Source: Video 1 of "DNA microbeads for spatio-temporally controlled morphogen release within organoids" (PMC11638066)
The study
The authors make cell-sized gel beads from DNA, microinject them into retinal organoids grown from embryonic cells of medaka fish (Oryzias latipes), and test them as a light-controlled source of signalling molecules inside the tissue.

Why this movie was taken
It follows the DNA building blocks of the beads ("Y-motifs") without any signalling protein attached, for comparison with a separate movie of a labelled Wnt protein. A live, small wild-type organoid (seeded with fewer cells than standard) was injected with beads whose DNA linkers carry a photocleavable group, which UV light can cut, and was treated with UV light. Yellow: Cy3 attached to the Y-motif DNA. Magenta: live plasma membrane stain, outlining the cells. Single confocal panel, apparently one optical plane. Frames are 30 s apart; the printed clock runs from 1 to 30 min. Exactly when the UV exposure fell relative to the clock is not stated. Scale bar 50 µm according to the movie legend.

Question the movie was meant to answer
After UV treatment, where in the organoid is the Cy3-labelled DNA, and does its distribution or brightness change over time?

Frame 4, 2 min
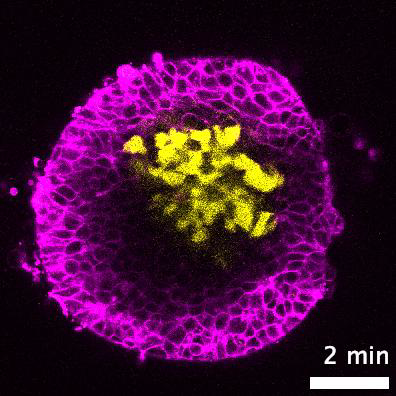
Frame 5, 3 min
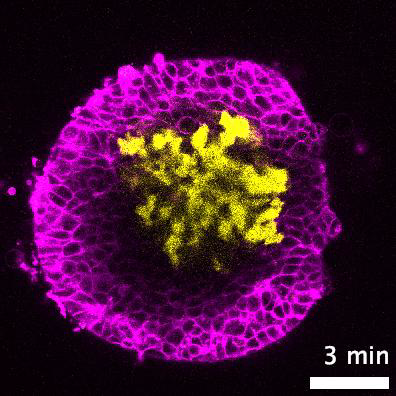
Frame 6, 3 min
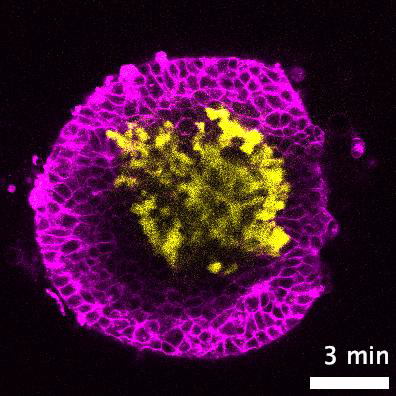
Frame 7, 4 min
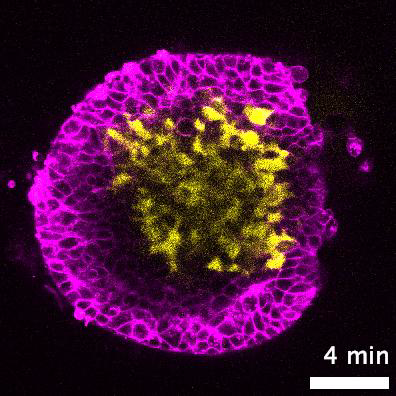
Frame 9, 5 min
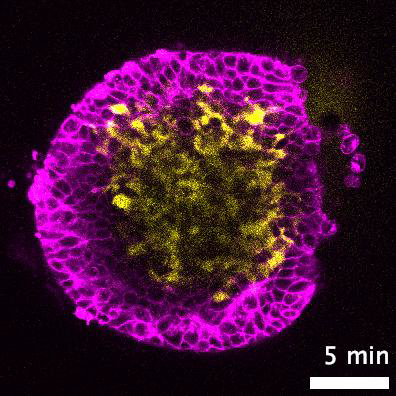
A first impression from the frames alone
The DNA deposit turns inside out: dense near-saturated blocks move to the margin while the former centre becomes dim. Frames: a compact saturated mass at 1 min becomes a notched, bright marginal rim around a dim, grainy core by 3-4 min, and compact blocks then sit beside or among inner epithelial cells. Established: simple diffusion from a central source leaves the centre as concentrated as, or more concentrated than, the edge. Inference: a brighter rim needs something else, such as bulk flow or gel pushed outward by swelling or injection pressure, trapping of DNA at a tight cellular wall, or a DNA-coated shell whose cap was sectioned first and whose equator was sectioned later. The notes treat this as outward movement, but the disc-to-ring sequence is also what a focal plane moving through a shell would give. Rim cells on two sides return near their starting appearance, which argues against a pure focus effect, but the interior could still have tilted.

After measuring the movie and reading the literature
DNA gel's bright edge: transport not shown
After UV light a compact clump of fluorescent DNA gel in one small fish retinal organoid gives way within minutes to a wide, grainy field with a bright arc at its top and right; the bright blocks do not measurably travel outwards, and on the right the optical slice itself changed at the same time, so the arc cannot be read as transport.

The first reader saw a DNA deposit turn inside out, blocks moving to the inner wall while the centre dims. What cannot be tested comes first: one plane, one organoid, no frame before UV and no uncut control, so the cause is inferred.

The brightness change is real. The original footprint loses nearly two thirds of its Cy3 in 4 min (165 to 59) while Cy3 outside rises almost fourfold. The ring is weaker than described: 7 of 12 sectors peak outward in frame 7, mainly top and right, the innermost bin stays brightest in frame 6, and the profile is nearly flat by frame 12.

Outward travel of blocks came out negative. In 8 of 8 intervals the median radial displacement of Cy3 patches was between -1.3 and +0.6 px, where a synthetic expansion gave 3.1-7.3 px. Block edges stay sharp, and bright patches appear beside patches that stay put. The early spread is wide and a 1-5% expansion per step is possible, so some outward shift remains allowed.

Was it the same slice throughout? Partly. Rim cells at top and bottom stop matching frame 1 in frames 4-5, when the organoid also shifts about 10 px and returns. Of 28 inner positions that gained DNA, 13 were readable afterwards: 7 of 13 show different cells, 6 of these on the right, beside the bright arc; the other 6 of 13 keep their cells and still gain DNA. So the right side changed section or its tissue moved, while elsewhere the spread is genuine. A stronger claim I first made, that cell texture vanishes wherever DNA arrives, mostly failed a noise control (7 of 28 beyond it). The outline hardly changes and membrane brightness by radius changes little, so a simple focus jump does not fit.

My best reading, at about even odds, is dissolving gel plus a tilt or shift that brings other dense gel into view on the right. Swelling or flow of gel, also vertically, is the main rival: related microgels swell as they erode, and DNA reaches the medium at the notch by frame 8.

The paper already shows these frames and a radial plot and describes a finite-radius peak as diffusion-limited release, although its simulation stays centre-peaked until late and its Methods say the plane barely touched the deposit. Supp. Figs 5, 7, 13 and 15 do not show it, and neither other movie tests it. What remains is a caution about reading this arc as transport.

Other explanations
1. Gel swelling or bulk flow, including vertical push into the plane and displacement of right-side tissue (about 0.25). For: 6 of 13 readable boxes gain Cy3 with the same cells; right-side tissue displacement could itself result from a push; partly decrosslinked microgels swell while eroding (PMC10606370); only 60% of linkers are cleavable; Cy3 in medium at the notch rises 2 -> 8.5 (f7) -> 20 (f8). Against: no net outward motion of Cy3 patches or inner membranes in the plane; right tissue shifted inward, not outward. Vertical expansion is untested.
2. Diffusion-limited release with retention in cell gaps, the authors' reading (about 0.2 for the bright edge; more for the later haze). For: same-cell boxes gain Cy3; haze and lines between cells after f8. Against: block edges stay sharp; their simulation stays centre-peaked until late.
3. Saturation, bleaching or display scaling alone (about 0.05): flattens or dims the centre but cannot add signal where there was none.
Whole-block lateral transport as main cause is a version of rival 1 and is the least supported part (<0.1).

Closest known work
PMC11638066 (source, opened) is nearest: same organoid, finite-radius peak reported and explained as diffusion-limited release. Left as new: only a caution, that blocks show no measured outward motion and the section changed on the right during those minutes.
PMC10606370 (opened, passages): microgels swell from partial de-crosslinking while eroding; same kind as rival 1, but disulfide acrylamide gels in solution.
PMC7912653 (opened, passages): DNA gel beads swell, shrink or dissolve with strand triggers; same material class, no light, no tissue.
PMC7083653 (search entry only): light-assembled Y-motif gels; opposite direction.

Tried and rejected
Rigid focus shift through a spherical shell: would need a clear rise in outline area (my estimate up to 20%); seen about -3%. Loss of roof-cell texture as proof of section change: not upheld as general, 7 of 28 boxes beyond the noise control. First box comparison used a 6-px search, too small for right-side shifts; repeated with 20 px, 7 of 13 still changed, though one same-cell box's rotated control reached 0.76, so that box is weak evidence. Cavity area by threshold was unstable. Membrane brightness by radius changed only slightly (61 -> 56 at 75-90 px), which speaks against a large opening of the cavity. First flow test had no positive control; redone.

